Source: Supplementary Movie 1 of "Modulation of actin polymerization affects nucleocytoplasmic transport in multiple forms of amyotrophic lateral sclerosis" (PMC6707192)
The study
The authors express normal or ALS-mutant PFN1, an actin-binding protein, in cultured mouse neurons and examine transport between nucleus and cytoplasm and the health of motor neurons.

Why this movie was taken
It is the live imaging of axon outgrowth. Primary mouse embryonic motor neurons were co-transfected with GFP (green, fills the whole cell and shows its shape) and V5-tagged PFN1, wild type or C71G mutant (V5 is not visible here). One day later they received 50 nM KPT-276, an inhibitor of the nuclear export receptor XPO1, or DMSO vehicle, for about 18-24 h. Widefield, ×20 lens, 3 days in vitro, one image every 10 min for 1 h; growth cones were tracked. Printed clock in minutes; scale bar 20 µm. The first and last frames seem to show different axons, so the file probably joins several clips, with the clock restarting; which condition each shows, and their order, is not known from the material unless labelled in the frames.

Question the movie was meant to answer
How does the axon tip move over one hour in each condition, and does this differ with the PFN1 form or the drug?

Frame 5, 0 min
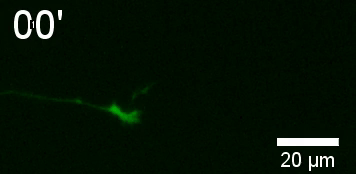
A motor neuron is extending its axon, and the growth cone at the tip does the steering and pulling. In growth cones generally, actin polymerises at the leading edge and pushes out filopodia and lamellipodia, while myosin draws the filaments rearward. Where adhesions grip the substrate, that flow becomes traction, and microtubules advance behind to consolidate new shaft. Profilin supplies ATP-actin to formins and Ena/VASP at growing filament ends. C71G destabilises PFN1 and makes it prone to aggregate, so it could slow outgrowth by disturbing actin or, as this study examines, nucleocytoplasmic transport. KPT-276 tests the second route by blocking XPO1, which exports many proteins from the nucleus, in the distant cell body.

The opening title card, "GFP, DMSO", names no PFN1, so this is most likely the baseline: GFP without added profilin, and vehicle only. At the start, this axon carries a spread, lobed growth cone about 10 µm long on a thin shaft. GFP fills the cytoplasm, so the bright cone reflects its greater volume, not more actin. Its irregular front suggests active protrusions, though one frame cannot show whether it is advancing, pausing or retracting. A small swelling on the shaft may be cargo in transit or a varicosity. The faint strand ahead is probably a thin protrusion joined by a link too dim to see, or another cell's process.

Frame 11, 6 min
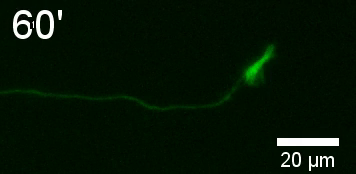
The axon advanced throughout most of this printed hour, its tip gaining about 50 µm in a straight line, and its growth cone steered it through a turn. It moved roughly 11-13 µm per 10 min for the first 30 min, then less evenly: slow to 40 min, fast to 50, nearly still by 60.

At 20 min the compact cone sends a protrusion to one side, and by 30 min the whole tip has followed it. Probably adhesion there let actin flow pull the cone over, with microtubules then filling the favoured side. The cone spreads into a fan by 40 min and a broader, thin-centred sheet at 50, then narrows to a spindle with a small side lobe. The shaft keeps the bend, suggesting it is anchored behind the cone.

The strand was gone by 10 min, favouring a transient protrusion, though not proving it. Shaft swellings change between frames and have faded by 60 min, consistent with cargo or passing bulges. If the opening title card applies, this is the baseline: motor neurons with only GFP and vehicle can extend about 50 µm in an hour, with bursts, a turn and a pause, so later clips need not be uniform to be healthy.

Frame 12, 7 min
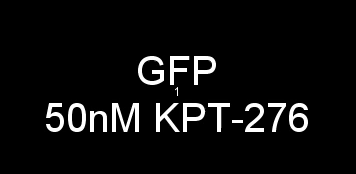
No cell is visible here: the recording has switched to a title card, "GFP, 50nM KPT-276", which most likely introduces the next axon. Because it names no PFN1, these neurons probably carry GFP without added V5-PFN1 and rely on their own profilin. The clip then asks whether the drug alone alters outgrowth in otherwise normal neurons. The axon just seen is its vehicle control, since the card before it read "GFP, DMSO".

KPT-276 belongs to a class of inhibitors that bind a cysteine in XPO1's cargo groove (PMC4200201), so proteins with a leucine-rich export signal build up in the nucleus. At 50 nM the block is probably partial. In other cells profilin-actin leaves the nucleus mainly through exportin 6, so the drug need not starve the growth cone of profilin-actin directly. Any effect on the tip would more likely arise through altered gene expression or protein supply from the cell body over the preceding 18-24 h.

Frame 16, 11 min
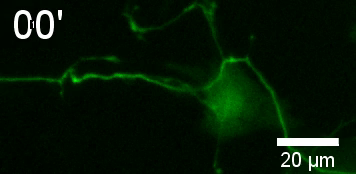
A GFP-filled motor neuron, or possibly more than one, starts its clip with an extensive set of neurites. It directly follows the title card, so it was probably treated with KPT-276 without added PFN1. The round, blurred glow is probably a cell body sitting above the focal plane of the flatter neurites. It cannot report XPO1 block, because GFP is small enough to diffuse through nuclear pores.

One process runs over 60 µm from the cell body and out of view. Partway along, at a sharp kink, it carries a short spur and a side branch that doubles back to a bright tip, though this could be where two neurites meet. Straight runs between corners suggest neurites under tension between adhesion points. The neurites look continuous rather than fragmented, so there is no overt degeneration after roughly a day of drug. With the clock at zero, no movement can be judged; the branch tip and the bulb on a thin process below the cell body are candidate growth cones.

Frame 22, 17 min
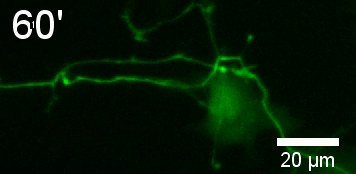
The side branch extended about 45 µm toward the cell body, so of the two candidates it carried the active growth cone; the bulb below the cell body barely moved. Its slender tip gained only about 4 µm per 10 min until 20 min, then surged by about 11 µm as it forked at 30 min. It splayed at 40 min, met the neurite beside the cell body by 50, and kept going to 60. Contact therefore did not stop it. It probably crossed or gripped that neurite and now lies along the next process, though widefield cannot show whether they touch. That process is bent, perhaps by traction, but the bend began before contact.

The spur at the kink opened into a lobe at 10 min, then became a thin, beaded process that lengthened and finally dimmed, as exploratory protrusions do when not stabilised.

If the title card applies, drug-treated neurons can still build axon rapidly, nearly matching the first clip, but two axons cannot establish a drug effect.

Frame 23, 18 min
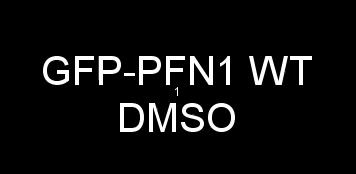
No neuron is visible here; a title card, "GFP-PFN1 WT, DMSO", most likely introduces neurons given extra normal profilin and only the drug's vehicle, so their XPO1 should be working. The hyphen could suggest a fusion protein, but the background describes GFP and V5-PFN1 as co-transfected, so GFP should still show cell shape rather than where profilin sits. Naming PFN1 here strengthens the reading that the two earlier clips, whose cards said only GFP, had no added PFN1.

This condition separates the effect of extra profilin from that of the mutation. Profilin's dose matters, though its direction is disputed: in fission yeast and in cells overexpressing it, profilin favoured formin- or Ena/VASP-built actin over Arp2/3 branching, whereas removing it from melanoma cells weakened Arp2/3 networks (PMC13582894). Neurons also keep their own profilins, so normal outgrowth next would suggest that the added wild-type protein is tolerated.

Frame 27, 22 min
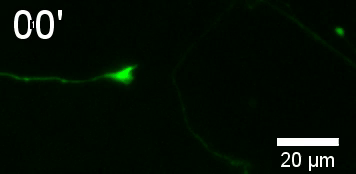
A motor neuron, probably carrying added wild-type PFN1 and vehicle according to the preceding title card, starts its clip with a well-formed growth cone on a thin, continuous axon. The cone is about 10 µm long and forks at the front into one pointed protrusion and one blunter lobe. It probably has actin-driven protrusions on two sides, with the direction of advance not yet settled. Its size resembles the first axon's, so extra wild-type profilin has not obviously collapsed the cone or stopped it spreading, although adhesion and cell-to-cell variation also set cone shape.

Small swellings dot the shaft without breaking it, so there is no overt degeneration. About 12 µm ahead lies a dim, bent process, probably a thinner neurite or one from a cell with less GFP. If the cone grows as fast as the first axon, it could reach that process within 10-20 min, which would test whether contact slows or redirects it. With the clock at zero, movement cannot yet be judged.

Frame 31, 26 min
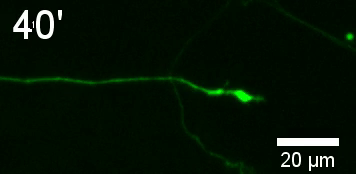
The growth cone crossed the dim process and kept growing, so contact neither stopped it nor visibly slowed it. It was up against the process at 10 min and past it by 20, and the tip gained about 10-12 µm in each 10 min, roughly 40 µm in all. That matches the first axon's faster phase.

Just beyond the crossing, the cone became compact and bent to one side, and the axon then followed that slant. Probably adhesion on that side redirected traction, with contact as a possible trigger. By 30 min it sent a thin, filopodium-like protrusion toward the other side, and by 40 min it was heading more nearly straight again.

A spur remained where the cone's rear had been, then disappeared by 40 min, while a swelling marks the cone's 30 min position. Old cone is thus being reshaped into shaft, probably as microtubules advance and lateral actin protrusions withdraw.

If the title card applies, added wild-type PFN1 is compatible with rapid, steered outgrowth.

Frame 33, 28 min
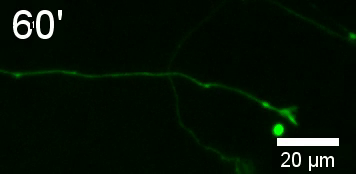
The axon kept elongating, then its growth cone slowed and opened out, probably switching from a compact, advancing form to an exploratory one. The tip gained about 11 µm between 40 and 50 min as a compact bulb, but only 4-5 µm by 60, when the cone was a thinner, two-pronged sheet. Its GFP signal fell as it spread, as expected when the same cytoplasm covers more area. Two competing protrusions probably divide traction, leaving the next direction unsettled.

The straighter heading at 40 min was brief: the cone turned back toward its earlier slant. The filopodium-like protrusion pointing the other way was gone by 50 min, so that side was not stabilised. The swelling from the 30 min cone shrank into slender shaft, and a new one at 60 min marks the rear of the 50 min cone, so consolidation continues.

The round body beside the cone has no visible attachment and is probably a loose GFP-filled fragment; the axon remains continuous. Over the hour it gained roughly 55 µm, much like the first axon.

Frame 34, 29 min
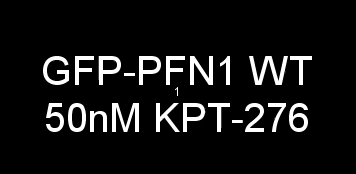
No neuron is visible here; a title card, "GFP-PFN1 WT, 50nM KPT-276", most likely introduces neurons carrying extra normal profilin with XPO1 partly blocked. As with the two GFP cards, the vehicle clip came first and the drug clip follows, so each construct is shown in DMSO and then with drug.

This clip asks whether the drug changes outgrowth when PFN1 is normal. In other ALS models, such as C9orf72 flies, reducing nuclear export eased degeneration, possibly by compensating for disrupted import (PMC4814715). Neurons with intact transport should have little to rescue, so I would expect growth close to the previous axon's 55 µm per hour, or slower if the drug traps needed proteins. A general boost here would argue against a mutant-specific rescue, though single axons cannot decide it.

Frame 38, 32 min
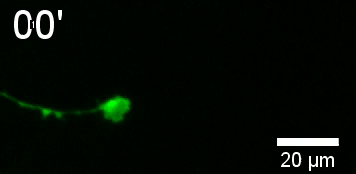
A motor neuron, probably carrying added wild-type PFN1 with XPO1 partly blocked if the title card applies, begins its clip with a rounded growth cone on a thin, continuous axon. The cone is about 10 µm across with a scalloped margin, and no long protrusion leads. This suggests short actin-driven lobes around its edge with no direction yet favoured, as in a pausing or exploring cone, although a compact cone can also advance quickly, as the previous axon's did.

Two small pointed side protrusions sit on the outer side of the shaft's curve, about 13-17 µm behind the cone. They may be remnants of an earlier cone not yet smoothed into shaft, adhesion points holding the curve, or early branches; withdrawal over the hour would favour remnants.

A day of drug has neither collapsed this cone nor fragmented the visible axon. No other neurite is visible ahead, so contact should be less of a complication here. Movement cannot be judged at time zero.

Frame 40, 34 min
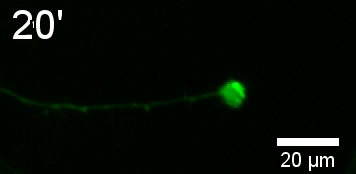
The growth cone was advancing, not pausing as I first suggested: it covered about 21 µm in the first 10 min and 16 µm in the second, nearly twice the rate of the first axon and of the wild-type PFN1 axon under its vehicle card. It stayed rounded and compact on a nearly straight path, fitting a cone that is gripping and moving rather than searching. Microtubules are probably following closely, since thin shaft forms right behind.

The two side protrusions shrank by 20 min, while small new spurs appeared along shaft the cone had recently laid down. That favours remnants or brief lateral protrusions over stable branches. The shaft's curve flattened by about 2 µm, leaving a faint tip of one protrusion in place. Probably the cone's pull straightened the axon while that tip stayed attached.

If the title card applies, partial XPO1 block plus wild-type PFN1 permits fast growth, against my expectation of similar or slower outgrowth; one axon cannot show a drug boost.

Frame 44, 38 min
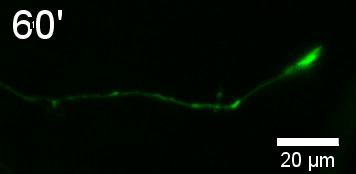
The axon kept growing, but its early sprint was not sustained. The tip gained about 13 µm by 30 min, only 3-5 by 40, then roughly 8-10 in each later interval, for about 70 µm along the hour's path. That exceeds the wild-type vehicle axon's 55 µm, but not by the twofold suggested earlier, and one axon cannot show a drug effect.

The round cone narrowed to a point aimed to one side, fanned out around the slow interval, then became a spindle as it moved on along that new heading. Probably the fan gripped the favoured side and traction then pulled it out. By 60 min the straight stretch behind the cone had lengthened and steepened while its bend moved rearward, as if tension had peeled shaft off weak attachments. Farther back the shaft grew wavier, suggesting local slack.

While the tip was slow, shaft that had been thin at 30 min became active: at 40 min a ragged lobe several µm across stood on it, with swellings between the lobe and the cone, and at 50 min side protrusions dotted a longer stretch. Because the shaft there had already thinned, the lobe is a new outgrowth, not leftover cone. It may be a trial branch or a travelling actin wave, which in cultured hippocampal neurons resembles a growth cone (PMC5741660). By 60 min most of it was slender shaft again, so no branch was kept.

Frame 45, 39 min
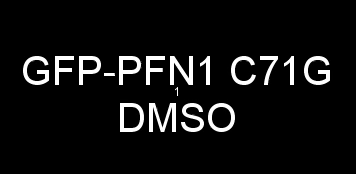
No neuron is visible here; a title card, "GFP-PFN1 C71G, DMSO", most likely introduces neurons expressing the ALS mutant with XPO1 uninhibited. The vehicle-then-drug order repeats, so a C71G clip with KPT-276 probably follows.

This clip should show the mutant's own effect, best compared with the wild-type vehicle axon's 55 µm. In other work C71G makes PFN1 unfold and aggregate, and it reduced axon outgrowth in cultured motor neurons (reviewed in PMC6776973). The neurons keep their own profilins, so slow growth would point to a toxic or dominant effect rather than simple profilin loss. If local actin assembly were failing, I would expect a small cone with few or unstable protrusions; if disturbed nuclear transport limited supply from the cell body, a well-spread cone might advance slowly. These overlap, and GFP reveals neither V5-PFN1 aggregates nor transport.

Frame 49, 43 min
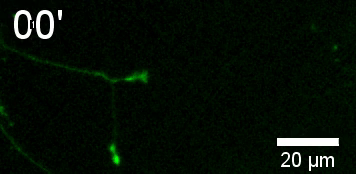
A motor neuron, probably expressing C71G PFN1 with XPO1 uninhibited if the title card applies, starts its clip with an axon that divides into two very different tips. The short branch, about 11 µm long, ends in a flared cone with a broad, notched front, suggesting actin-driven protrusion at both corners. So the mutant has not abolished cone spreading, which weakens the case for outright failure of actin assembly.

The other branch runs about 27 µm on a very thin, dim shaft to a bright, two-lobed bulb without visible protrusions. GFP there mainly reports thick, packed cytoplasm. It could be a retraction bulb, a stalled tip or a compact advancing cone like those seen earlier; withdrawal toward the fork would favour the first. The axon dips at the fork toward this branch, suggesting that it bears tension and its tip is still attached.

The branches may compete for microtubules and membrane, complicating comparison with the unbranched wild-type axon. The shafts look continuous, and movement cannot yet be judged.

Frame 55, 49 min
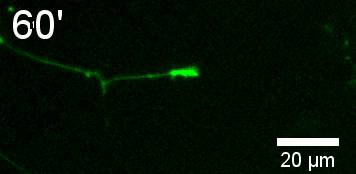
The axon resolved its fork by withdrawing one branch and keeping the other. The bright bulb was a retraction bulb: its branch shortened from about 27 to 18 µm by 30 min, the bulb was dim by 40, and only a short stub remained by 50, with a faint trace beyond it at 60. The bulb's GFP fell roughly sixfold by 40 min while the surviving branch and cone about doubled theirs, and beads lay along the thinning shaft, so cytoplasm probably drained back through the fork. The fork was pulled into a V toward the lost branch at 50 min, so a strand too dim to see probably still held it under tension.

The surviving cone gained only about 4 µm in 30 min, then jumped 7-8 µm, stalled or slipped back slightly while spreading side lobes, and gained about 6 more, roughly 16 µm in all, or nearer 13 if a slow drift shared by neighbouring specks is subtracted. The fork also slid a few µm rearward, so the branch itself grew more than its tip moved, from about 12 to 31 µm. The surge began as the other branch faded, consistent with competition for microtubules and membrane, though unproven; models of shared tubulin produce such trade-offs (PMC3911915).

If the title card applies, the C71G axon grew far less than the wild-type vehicle axon's 55 µm. Its cone still protruded, so poor persistence or supply fits better than total actin failure. Branching is a confound, and this is one axon.

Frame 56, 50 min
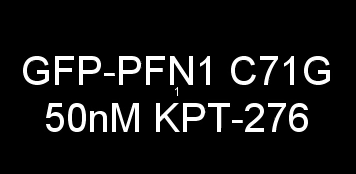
No neuron is visible here; a title card, "GFP-PFN1 C71G, 50nM KPT-276", most likely introduces neurons expressing the ALS mutant with XPO1 partly blocked. It completes the vehicle-then-drug order seen for GFP and for wild-type PFN1.

This is the rescue test. If C71G slows axons by disturbing nucleocytoplasmic transport, holding back export could restore the nuclear supply of proteins, and so the gene expression and supply on which the distant growth cone depends. Outgrowth should then rise from the mutant vehicle axon's 13-16 µm toward the roughly 45-70 µm of the earlier clips. If misfolded PFN1 mainly harms actin locally, the drug should help little, since it would not be expected to refold the protein. Faster growth alone would not prove rescue: the wild-type drug axon was also fast, and the mutant vehicle axon was withdrawing a branch, so its small advance may understate mutant growth.

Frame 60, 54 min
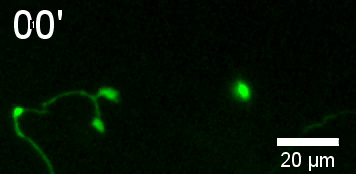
A motor neuron, probably expressing C71G PFN1 with XPO1 partly blocked if the title card applies, starts its clip with an axon forked into two compact tips. One tip is a blunt cone about 7 µm long, almost at the fork; the other is a smaller, pointed one on a thin branch reaching about 11 µm from it. Neither is widely spread, so either could be advancing, stalled or withdrawing. Because the mutant vehicle axon also began forked, branch competition is a more similar confound here, and whether one branch is lost will matter as much as tip speed.

Farther back, the axon turns sharply at a bright swelling, probably a varicosity or old cone site anchored to the substrate, and a small spur marks another kink. The visible axon remains continuous. The bright oval body about 40 µm ahead has no visible attachment and may be a fragment; the dim process beyond probably belongs to another neurite. Movement and rescue cannot be judged at time zero.

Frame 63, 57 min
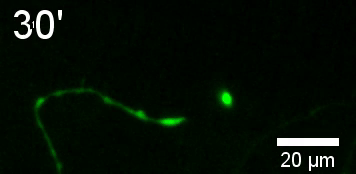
The axon resolved its fork within 10 min and then advanced on one growth cone, whose tip is now about 22-27 µm beyond the starting tips, depending on which is counted. The loose body and the distant neurite both slid the other way by about 4-5 µm, so the whole field drifted and the true advance is nearer 27-32 µm. At 10 min a single spread cone lay on the line of the thin branch, ahead of both old positions. Probably the pointed tip took over: a small bright bead left near the blunt tip's site, gone by 20 min, favours loss of that tip, though a merger is possible.

The cone gained about 10 µm by 20 min while putting out side protrusions, and about 10 more by 30, once drift is allowed for, as it narrowed to a spindle, leaving swellings where earlier cone had been.

The rear corner I called anchored moved at least 8 µm forward as its swelling shrank and the wavy shaft straightened. Traction probably peeled it free, so some advance may be taken-up slack rather than new axon.

If the title card applies, this mutant-plus-drug axon has outgrown the mutant vehicle axon's full hour in half the time. This fits rescue, but here the branch competition ended much sooner.

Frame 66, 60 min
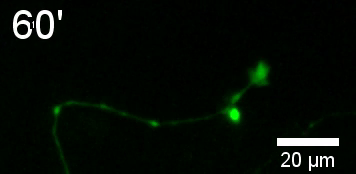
The growth cone stalled, then surged and turned sharply, bringing its path to roughly 65 µm for the hour once drift is allowed for. By 40 min its body had slipped back 2-4 µm while a thin protrusion probed ahead; the shaft was kinked, as if traction had eased and left slack. A spread cone reached the loose oval body by 50 min, about 11-13 µm on, then left it at an angle and gained about 23-26 µm by 60, the fastest step of this clip.

The axon now bends beside that body, so the cone probably steered along or away from it. The body seems to shift opposite to the turn, but the distant neurite shifts by the same amount, so this is the field drifting and gives no sign of a push. A brief spur behind the cone was absorbed.

The rear corner was dragged another 4-6 µm forward as the shaft straightened, so part of this advance is again slack taken up. Over the hour the axon in view lengthened by only about 40 µm, the rest of the tip's path coming from shaft moved forward and from turns.

If the title cards apply, the mutant axon with drug approaches the range of the unmutated clips by tip path and falls somewhat short by axon added, against 13-16 µm of tip advance with vehicle. That fits export inhibition restoring outgrowth, but single, unequally branched axons cannot prove rescue, and GFP does not report transport.

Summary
Each motor neuron extends its axon by a growth cone, where (from other work) actin protrusion and adhesion generate traction while microtubules consolidate new shaft behind. The joined file holds six clips, each introduced by a title card and each with its own printed hour. With GFP and DMSO (labels 0-6 min), the axon advanced about 50 µm, turning after a side protrusion at printed 20-30 min. In GFP with KPT-276 (11-17), a branch grew about 45 µm and continued past another neurite. With wild-type PFN1 and DMSO (22-28), the axon crossed a process and gained about 55 µm; with drug (32-38), it sprinted at first and gained about 70 µm, its shaft briefly sprouting a lobe and side protrusions while the tip slowed. With C71G and DMSO (43-49), one branch withdrew by printed 50 min while the surviving cone gained about 13-16 µm. With C71G and drug (54-60), the axon resolved its fork within 10 min, stalled, then surged and turned, its tip covering roughly 65 µm while the axon in view lengthened about 40 µm. Cones alternated between compact and spread forms, and old cone was reshaped into shaft.

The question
The movie answers this partly. Tips advanced in bursts, with pauses and turns, in every condition; slips back appeared only in the two C71G clips. The clearest difference is the C71G vehicle axon (43-49 min), whose tip advanced far less than the wild-type vehicle axon's (22-28). The C71G drug axon (54-60) returned to the wild-type range by tip path, though the axon it added (about 40 µm) was less than the wild-type vehicle axon's 55 µm and well above the mutant vehicle axon's roughly 17 µm. That fits XPO1 inhibition restoring outgrowth. Wild-type with drug (32-38) was only somewhat faster than with vehicle, and GFP with drug (11-17) was not faster than its vehicle control (0-6), so a general boost is not evident. But each condition shows one axon, both mutant axons began forked, and some of the C71G drug axon's advance was slack taken up. Conditions rest on title cards, the field drifts by several µm in the two C71G clips, and GFP does not report nuclear transport.

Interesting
1. The C71G vehicle axon's surviving cone surged as its sister branch faded (printed 30-50 min), and its branch gained GFP as the bulb lost it, so branches may compete for shared supplies, and C71G might slow that choice. Confidence is moderate for cytoplasm draining back, low for a C71G effect: there is one example per condition. Test: score fork lifetime in many neurons with labelled microtubule tips, and sever one branch by laser.

2. In the C71G drug axon, a rear corner moved at least 12 µm forward in two main steps as the shaft straightened, so tip advance exceeded the axon added. The movement is clear and is not drift; weak shaft adhesion as its cause is a guess, and in other neurons the microtubule array itself moves forward in bulk (PMC5544698). Test: measure axon length along the shaft with docked mitochondria as markers, on stronger and weaker substrates.

3. Cones continued after meeting other neurites or a loose body, and two turned nearby: the wild-type vehicle axon and the C71G drug axon. The body did not move relative to a neighbouring neurite by more than about 1 µm during that turn, so nothing shows it was pushed, and contact causing the turns is a low-confidence guess. Test: place coated beads ahead of cones, with adhesion blocked or intact, and image in three dimensions.

